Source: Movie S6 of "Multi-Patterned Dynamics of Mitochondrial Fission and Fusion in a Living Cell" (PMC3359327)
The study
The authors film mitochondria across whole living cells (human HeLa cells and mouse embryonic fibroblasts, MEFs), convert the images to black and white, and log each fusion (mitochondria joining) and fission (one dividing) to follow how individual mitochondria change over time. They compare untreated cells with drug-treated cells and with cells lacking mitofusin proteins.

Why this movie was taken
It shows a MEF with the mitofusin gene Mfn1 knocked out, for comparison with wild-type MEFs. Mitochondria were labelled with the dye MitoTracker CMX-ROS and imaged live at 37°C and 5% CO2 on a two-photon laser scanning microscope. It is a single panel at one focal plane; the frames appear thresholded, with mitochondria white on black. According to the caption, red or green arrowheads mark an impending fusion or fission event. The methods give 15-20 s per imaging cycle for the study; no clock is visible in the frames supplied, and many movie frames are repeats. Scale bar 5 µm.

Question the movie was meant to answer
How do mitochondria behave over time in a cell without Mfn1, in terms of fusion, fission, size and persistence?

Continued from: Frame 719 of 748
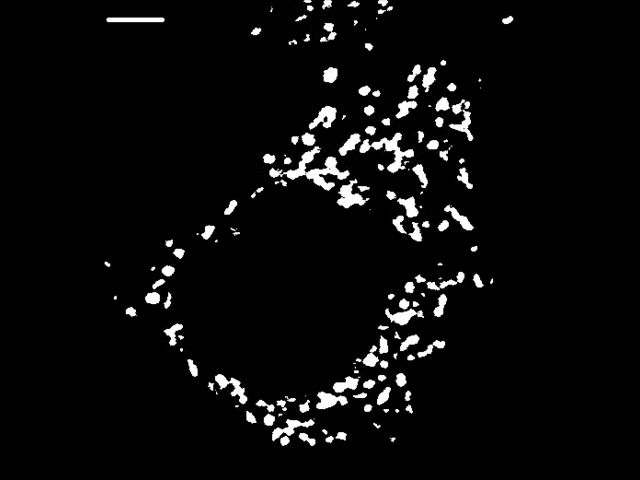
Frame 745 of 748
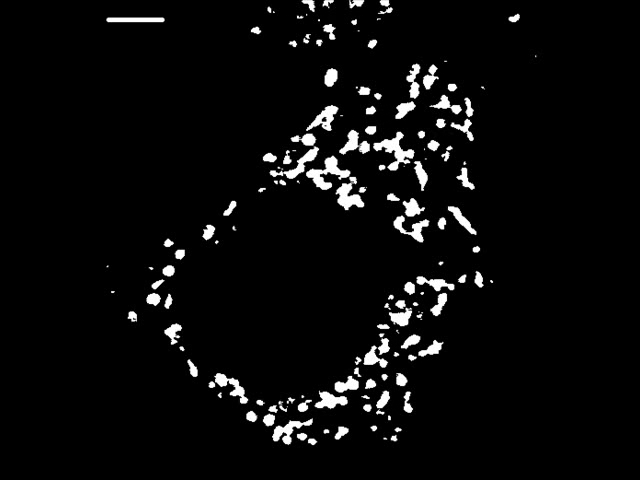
The Mfn1-null cell ends the movie as it began: its mitochondria still exchange partners, but the population stays mostly short. Within one new image, probably 15-20 s, the long chain above the nucleus splits into a slanted rod and a branched body, as Drp1 constriction would do. Nearby, two curved mitochondria and a small sphere join through a thin bridge into a U-shaped body. On the opposite nuclear border, neighbouring pieces consolidate into a rod while the outermost remains apart. At the outer edge, a branched mitochondrion loses its upper arm.

These joins are compatible with residual Mfn2-supported fusion, but a single image cannot show whether they last or involve matrix mixing. On the sparse flank, the sphere and its thin neighbour remain separate and little changed. Overall, losing Mfn1 does not appear to stop remodelling; long forms arise but seldom persist, while some isolated spheres keep their identity. Whether rates differ from wild type needs the event counts.

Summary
Mitochondria in this Mfn1-null fibroblast were short from the start, yet kept joining and separating throughout. Normally Mfn1 and Mfn2 fuse outer membranes, OPA1 fuses inner ones and Drp1 divides mitochondria; here Mfn2 is the only mitofusin left, so it probably supports whatever fusion remains. The file holds 50 distinct images, which at 15-20 s per cycle puts the movie at roughly 12-16 minutes, an estimate because no clock is shown.

At frame 1 most mitochondria were spheres or short rods around the nucleus. By frames 91-135 (about 1.5-3 min), a tubule and a 7 µm branched body had formed and come apart. Another chain of about 6 µm arose by frame 569 (about 9-12 min) and broke up in the next image, its parts joining other neighbours. The longest connected outline, about 9 µm at frame 465, lay in the perinuclear crowd, where packing can mimic fusion. About 70% of apparent joins lasted three images or fewer (under a minute). Pieces above 0.15 µm² fell only slightly, from about 110 to 102 per image, so the population stayed short, with at most a small drift toward fewer, larger pieces.

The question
Partly answered. Without Mfn1, mitochondria stay small but dynamic: apparent joins and splits balance closely, and long forms seldom persist. Persistence is uneven: a stout mitochondrion above the nucleus joined the S-shaped tubule at frames 75, 105 and 135, then stood alone from 151 to the end at nearly constant area (about 1.1-1.4 µm²), becoming rounder, while neighbours repeatedly changed partners.

In the study's companion movies, one cell each, the typical longest outline was about 14.5 µm in wild type, 5.8 µm here and 3.9 µm without both mitofusins. Apparent joins per piece per image interval were 0.10, 0.07 and 0.03. Short-lived joins were equally common in wild type, so size separates these two cells better than join lifetime does. Joins in the double knockout are probably contact or overlap, because both mitofusins are absent; some of those here must be too. Density and timing may differ between cells, and nothing here shows that Mfn2 causes the joins. The 16 arrowheads alternate between fusion and fission at fixed spacing, so they are examples and not a count.

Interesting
1. On the sparse flank, one sphere meets the same thin neighbour in three main bouts, joined for 2, 6 and then 12 images (frames 301-315, 359-435 and 509-675, the last about 3-4 min), and parts each time. A tether may dock them without completing fusion. Human MFN2 forms sustained, strongly tethering dimers, but this depends largely on a primate-only residue and may not hold in mouse (PMC6820788). Fairly sure of the bouts, unsure of the mechanism. Photoactivate matrix GFP in one partner and watch for transfer, with and without Mfn2.

2. Two spheres on that flank hold nearly the same positions from 211 to 745. One grew from about 0.24 to 0.77 µm²; the other appeared at full size, about 0.7 µm², between successive images, which favours entry into focus for that one. The first may have swollen or fused with fragments. Fairly sure they persist, unsure why. Test with z-stacks, a reversible potential dye such as TMRM, and OPA1 staining.

3. Apparent joins per piece were about twice as frequent in the crowd above the nucleus as on the flank (0.086 against 0.038 per interval), yet per close pair of neighbours they were similar (0.25 and 0.23). Encounter rate, rather than fusion competence, may therefore limit joining on the flank. Moderate confidence for one cell, because the flank gave only 27 joins and crowding creates false contacts. Repeat in 3D, before and after microtubule disruption.

